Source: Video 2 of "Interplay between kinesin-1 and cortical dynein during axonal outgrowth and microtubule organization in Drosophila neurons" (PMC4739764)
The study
The authors use cultured Drosophila neurons and S2 cells to ask how microtubule motors organize microtubules as cell processes form and grow. They follow fluorescent markers for the two different ends of microtubules in living cells.

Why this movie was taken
It is part of checking a marker before it is used in later experiments. A Drosophila S2 cell, not treated with drugs to fragment its microtubules, expresses GFP-CAMSAP3 (shown green), a mouse protein from a family reported elsewhere to bind microtubule minus-ends, and mCherry-tubulin (shown red), which labels microtubules. Overlap looks yellow. The movie opens with a title card. The whole cell is on the left, with two dashed boxes, Area 1 and Area 2, each enlarged on the right. A clock in seconds is printed; the last frame reads 295 sec. The frame interval for this movie is not clearly stated. Spinning-disk confocal, 100x lens. Scale bar 10 µm according to the video caption (the related still figure says 5 µm).

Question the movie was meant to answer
Where is the GFP-CAMSAP3 signal relative to microtubules, and how do the labelled sites behave over time?

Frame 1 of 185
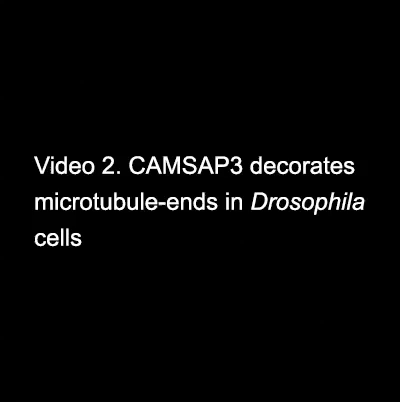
The system is the microtubule network of a Drosophila S2 cell, a polar scaffold of tubulin polymers whose two ends behave differently. Plus ends alternate between growth and shrinkage as tubulin is added and lost. Minus ends are less active, and in cells they are usually capped, anchored or stabilised. Work in other cells shows that CAMSAP family proteins, including the fly homologue Patronin, recognise free minus ends and protect them from depolymerases such as kinesin-13. Interphase S2 cells are known to rely little on centrosomes, so many of their minus ends probably lie scattered through the cytoplasm, where such a protein could find them.

Here the cell expresses mouse GFP-CAMSAP3 with mCherry-tubulin, and its microtubules have not been fragmented by drugs. A faithful minus-end marker should form discrete patches at one end of a microtubule, and those patches should persist while the opposite end grows and shrinks. Label along whole lattices, or at both ends, would weaken its use for reading polarity.

No cell is visible yet, so its present state cannot be judged. The opening card says CAMSAP3 "decorates microtubule-ends", which is the authors' conclusion, and it does not say which end; the coming frames must supply that evidence.

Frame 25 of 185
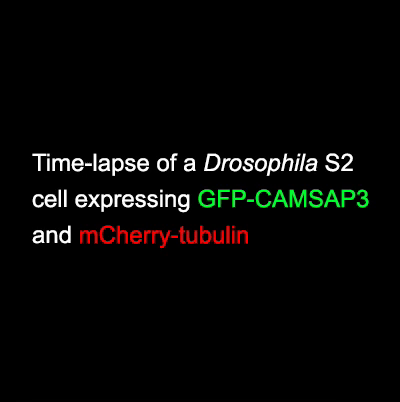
The cell is still not in view, so the microtubules and their ends cannot be judged yet; a second card only confirms that one living S2 cell carries both GFP-CAMSAP3 and mCherry-tubulin.

That pairing sets what can be learned. Tagged tubulin is built into the polymer along with the cell's own, so mCherry-tubulin should show a microtubule lengthening, shortening or sliding, over a haze of unpolymerised subunits. GFP-CAMSAP3 reports only where that protein gathers. Neither marker identifies polarity alone: the end opposite a CAMSAP3 patch must be seen to grow and shrink while the patch stays on its own end. The mouse protein is also added to cells that presumably still have their own Patronin, and excess CAMSAP could spread along the lattice or stabilise ends, so patch length and behaviour may partly reflect expression level.

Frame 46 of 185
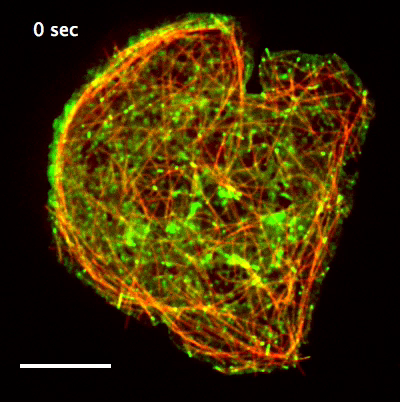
The S2 cell organises its microtubules without one dominant centre. mCherry-tubulin shows a crisscrossing interior mesh, enclosed by thick bundles that bend along the cell margin, probably because long microtubules meet the cortex and are deflected and gathered there. This fits the earlier suggestion that minus ends are scattered.

GFP-CAMSAP3 gathers mainly in many small dots and short rods, including some near the cell edge, rather than coating every filament evenly. That is the pattern expected if it recognises limited stretches of microtubule, though the orange tint of many filaments leaves room for weak lattice binding. The mesh is too dense to assign most dots to an end.

Larger CAMSAP3 clumps lie deeper in the cell. Filaments converge on at least one that overlaps tubulin, so it may cluster several minus ends; others show little tubulin and could be aggregates from overexpression. This is time zero, so persistence and polarity remain untested.

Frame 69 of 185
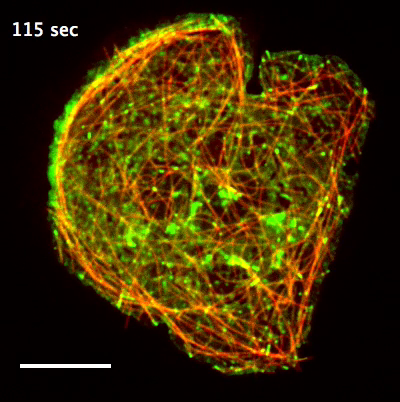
The cell keeps many of its CAMSAP3 sites in place while the microtubules around them rearrange. Over 115 s the large inner clumps barely move, and several small dots and rods, including a short rod near the lower corner of the cell, can still be recognised. Meanwhile individual mCherry-tubulin filaments in the mesh and lower margin change course or are replaced, although the thick marginal bundles hold their overall path. Plus-end growth and shrinkage, together with sliding or bending by motors, probably drive this turnover, but crowding hides which contributes.

Such persistence is what capped, anchored minus ends should show, and it argues against CAMSAP3 riding on growing plus ends, which would carry it away within tens of seconds. It is not proof: immobile aggregates would also persist. The elongated clump that keeps filaments converging on it is the better candidate for a minus-end cluster. Some smaller dots do shift or fade, perhaps with moving microtubules or out of focus. A single filament with one marked, stable end is still needed.

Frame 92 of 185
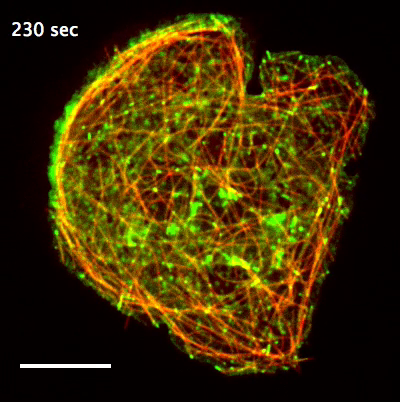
The microtubule network keeps remodelling around CAMSAP3 sites that stay put. Over these further 115 s, mCherry-tubulin filaments in the interior re-route, with curved ones below the elongated clump changing course, while the large clumps, the short rod near the lower corner and the bright rods in the small lobe beside the notch hold their places. Growing plus ends in S2 cells typically advance several micrometres per minute, so a plus-end-bound protein would have crossed much of this field by now. Nearly four minutes of persistence therefore strengthens the case for stable, probably anchored sites, and the elongated clump still has filaments joined to it.

The marginal bundles also barely change, so immobility alone cannot single out minus ends. CAMSAP3 additionally keeps a bright rim outside the left bundle, where little tubulin is visible; this may be a cortical or unbound pool, so not every GFP signal should be read as a microtubule end. Which end the dots mark remains unresolved.

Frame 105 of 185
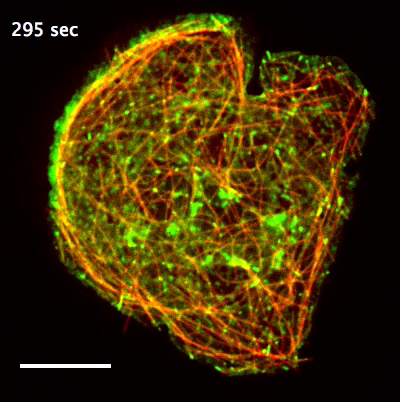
Most CAMSAP3 sites stay where they were through the end of this five-minute sequence, while the microtubules between them continue modest remodelling: some mCherry-tubulin filaments crossing the cell's middle shift course, but the marginal bundles and inner clumps hold. At the lower left margin a thin filament that has projected beyond the CAMSAP3-labelled edge throughout, with no detectable CAMSAP3 on it, lengthens by about 0.4 µm in the last minute (taking the scale bar as 10 µm). That could be a growing plus end or a microtubule sliding outward.

The central clump below the notch now deserves the same reading as the elongated one. Several filaments meet at its tubulin-overlapping side and remain joined as the mesh changes, so it probably gathers stabilised microtubule ends rather than being only an aggregate. Just above it, beside a sparse patch of cytoplasm, short filaments appear to finish at small CAMSAP3 dots that persist for these 65 s. These are the closest yet to single marked ends, and they support end binding over uniform lattice coating, although a filament leaving the focal plane could look similar.

No marked filament can be followed to an opposite end that grows and shrinks, so stable minus ends remain the best interpretation, not a demonstrated polarity.

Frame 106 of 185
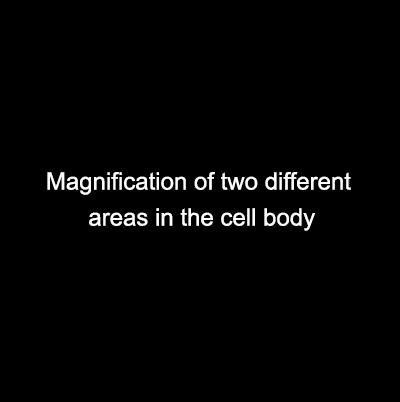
The microtubule network gives no new evidence here, because a card announcing magnified views of two areas in the cell body replaces the cell. The reading at 295 s therefore stands: CAMSAP3 marks persistent sites, some apparently at filament ends, with polarity unproven.

Closer views could help where the whole-cell mesh was too crowded. If CAMSAP3 caps minus ends, a patch should stay at one tip of an mCherry-tubulin filament while the free tip lengthens and shortens. If motors slide that filament, patch and filament should move together. A patch that followed the growing tip, or spread along the filament as it lengthened, would argue against simple minus-end capping. The areas were presumably chosen for clarity and probably come from this same recording, so they may show the behaviour of selected sites without telling us how common it is across the cell.

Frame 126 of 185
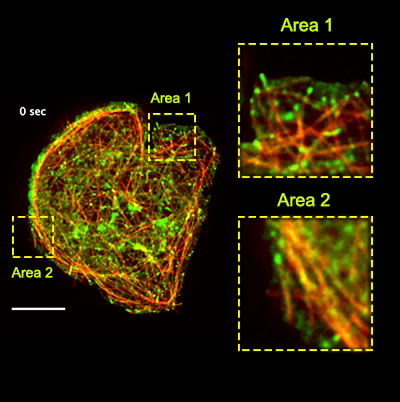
The clock is back at 0 sec, so this is the same cell at the start of the same recording, now magnified, and the repeat is not independent evidence.

In the lobe beside the notch (Area 1), CAMSAP3 occupies separate dots and short rods, roughly a micrometre or less if the scale bar is 10 µm, while long stretches of the crossing mCherry-tubulin filaments carry little of it. This strengthens the case for restricted binding over uniform coating. Rods rather than points fit work elsewhere showing that CAMSAP2 and CAMSAP3 can remain on lattice laid down at a growing minus end [PMC6469034]. Some dots near the lobe's edge sit at the outer ends of faint filaments, as if those microtubules point their marked ends at the cortex; others have no clear filament.

At the left margin (Area 2), a thin filament outside the thick bundle appears to run from a bright CAMSAP3 patch to an unmarked tip, with only weak label along its length. A second, fainter filament pokes outward across it, and a very faint CAMSAP3 dot lies at its outer tip, so this too may be a marked end, here pushed against or beyond the cell margin. A third short filament, leaving the bundle nearby, ends without a clear patch. The first two are candidate minus ends and the third a candidate plus end, but only their behaviour over time can test that.

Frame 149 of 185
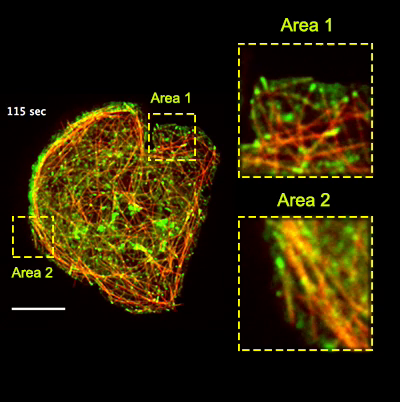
The cell moves microtubule ends and their CAMSAP3 labels as units, which is what a tightly bound end marker should do. In Area 2, the faint outward filament is drawn inward: its outer tip and the CAMSAP3 dot on it retreat together by about 0.5 µm in 20 s, pause, move in again to about 0.9 µm by 85 s, then slip back slightly and settle at the cell edge. The dot brightens as it comes in. A motor sliding the filament, or the membrane drawing in a thin protrusion, would explain this; with no mark along the filament, shortening at that end cannot be excluded.

The nearby bare filament behaves differently. Its unpatched tip advances about 0.7 µm in the first 50 s and then holds, probably as a growing plus end, although its other end is lost in the bundle and sliding could look the same. The thin filament keeps its patch at one end with only a slight shift, and its bare tip shows no clear net change.

In Area 1, one edge dot and the filament end beneath it move outward by about 0.6 µm in the first minute and then partly return, more probably a sliding microtubule than drift, because neighbouring dots hardly move. Another dot above the central crossing leaves its place within 5 s. The bright rod briefly divides in two at 10 to 20 s and rejoins, then stays short, and by 115 s it appears to cap a filament running deeper into the lobe. Stable label therefore does not mean immobile microtubules.

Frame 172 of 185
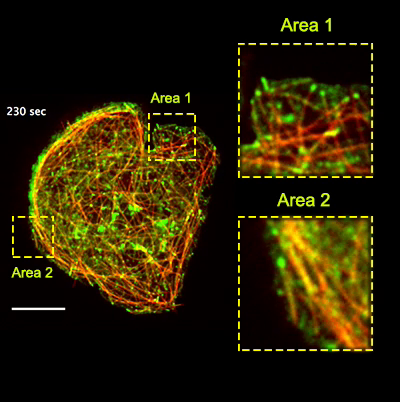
Most CAMSAP3-marked ends remain stable for another 115 s, and the best-resolved filament still carries a patch at one end only. In Area 2, the thin mCherry-tubulin filament keeps its patch at the upper end and a bare tip at the other. The patch becomes rounder, but the filament shows no clear net growth or shrinkage, so it still cannot reveal polarity. Both ends may be held at the cortex, or brief growth and shrinkage may cancel out. The CAMSAP3 dot that was drawn inward earlier now holds its place at the cell edge and stays bright, whereas the tip of the nearby bare filament, after holding, draws back by about 0.3 µm. An end that extends, pauses and then retreats is what a dynamic plus end would do, but sliding is not excluded.

In Area 1, the bright rod neither spreads along its filament nor moves away. A second filament also seems to reach it from below, so it may gather more than one stabilised end, although two filaments simply crossing there could look alike. The edge dot that had been shifting with its filament makes one more outward excursion, returns about 0.3 µm by 165 s and then stops. The end may have become anchored, or the force moving it may have ceased. The sites are therefore long-lived, but not all equally still.

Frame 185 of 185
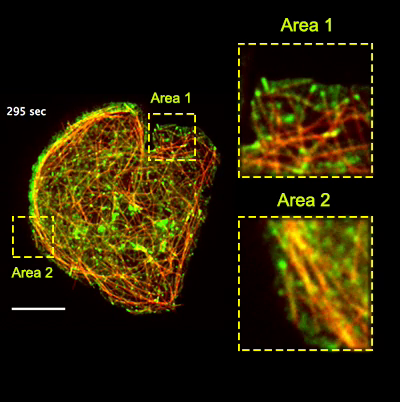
The marked sites show no clear change over the last 65 s, so CAMSAP3 occupies several of the same short stretches from the start of the recording to 295 s. In Area 2, the patch stays at the upper end of the thin mCherry-tubulin filament, while the opposite tip remains bare and in about the same place. A freely dynamic plus end would usually grow or shrink visibly within a minute or two, so this one is probably paused or held at the cortex. The CAMSAP3 dot at the cell edge, which arrived with its filament tip, also stays, while the separate bare filament beside it draws back by roughly another 0.3 µm. In Area 1, the bright rod stays short and in place and the edge dots are still, although nearby filaments shift slightly.

The cell therefore supports localised, long-lived CAMSAP3 binding at one end of the clearest filament, and label that stays with a filament end when that end moves, as expected for a minus-end cap. It does not prove polarity: the bare tip that lengthened and then retreated belongs to a filament whose other end is hidden in the bundle, so a marked stable end and a dynamic bare end have not been seen on one microtubule. Seeing a plus-end marker such as EB1 at the opposite end of the same filament would test it directly.

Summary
This S2 cell maintains a microtubule network in which long-lived CAMSAP3 sites coexist with moving and remodelling filaments. At 0 s, mCherry-tubulin shows a crisscrossing mesh inside thick marginal bundles, with no single dominant centre, and GFP-CAMSAP3 forms dots, short rods and larger inner clumps. By 115 s many interior filaments have changed course, probably through plus-end growth and shrinkage plus motor-driven sliding or bending, while the bundles, clumps and many smaller sites hold their places. This continues to 295 s: about 57% of CAMSAP3 spots still have a spot within about 0.2 µm of their starting place, against 8% expected by chance.

The enlargements replay the same 295 s. In Area 1, a rod in the lobe stays short as neighbouring filaments re-route, and one edge dot moves out and back with its filament end before stopping at about 165 s. In Area 2, a thin filament keeps a patch at one end and a bare opposite tip, with no clear net length change. A second filament, tipped by a small CAMSAP3 dot, is drawn inward by about 0.9 µm over 85 s with the dot staying on its tip. A third, bare tip advances about 0.7 µm and later retreats about 0.5 µm. In interphase S2 cells Patronin, the fly homologue, protects minus ends from kinesin-13 [PMC4943857]. Here that function is inferred from persistence, not tested. Sizes take the scale bar as 10 µm.

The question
The movie answers partly. CAMSAP3 concentrates at restricted sites along the microtubule network, some apparently at filament ends, rather than coating filaments evenly, though weak label along filaments is present. The clearest case is the thin Area 2 filament, patched at one end only (frames 126, 149, 172 and 185); the Area 1 rod appears to cap a filament by frame 149. Many sites persist almost in place through 295 s (frames 46, 69, 92 and 105). Others move, and where the filament can be seen the label travels with its end (Area 2, frames 126 to 144). That argues against tracking of growing plus ends and fits stable minus ends on microtubules that can still be displaced. Polarity remains unproven, because no marked filament shows its own bare end growing and shrinking, and crowding hides most ends. In a companion movie of a different S2 cell, EB1 and CAMSAP3 form separate puncta, which supports the minus-end reading from outside this movie.

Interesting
1. Filaments meet at the central and elongated CAMSAP3 clumps and stay joined to them. These could be non-centrosomal organising sites; other clumps show little tubulin and may be overexpression aggregates. Confidence is moderate for association, low for organising. Watching regrowth after cold depolymerisation with an EB1 marker, at low or endogenous CAMSAP levels, would test it.

2. CAMSAP3 forms a thick rim outside the left marginal bundle, about three times brighter than the band along the opposite margin. It may bind a local cortical partner, as Patronin does through the spectraplakin Shot at the oocyte cortex [PMC4943857], or that edge may simply be thicker. I am confident of the asymmetry, not its cause. A volume or membrane marker, loss of Shot, actin and spectrin disruption, and photobleaching would help.

3. Two kinds of microtubule project at the left margin. In Area 2 the projecting tip carries CAMSAP3 and is pulled in. Farther down, a filament without detectable CAMSAP3 projects about 1.7 µm beyond the labelled edge from 0 s, holds steady, and lengthens by about 0.4 µm after 240 s. Either end may therefore be able to deform the membrane. Kinesin-1 slides microtubules in S2 cells [PMC7021487], but no motor is reported here. Confidence is good for the movements, low for their cause. Membrane and EB1 markers, with kinesin-1 or dynein depletion, could separate growth from sliding.

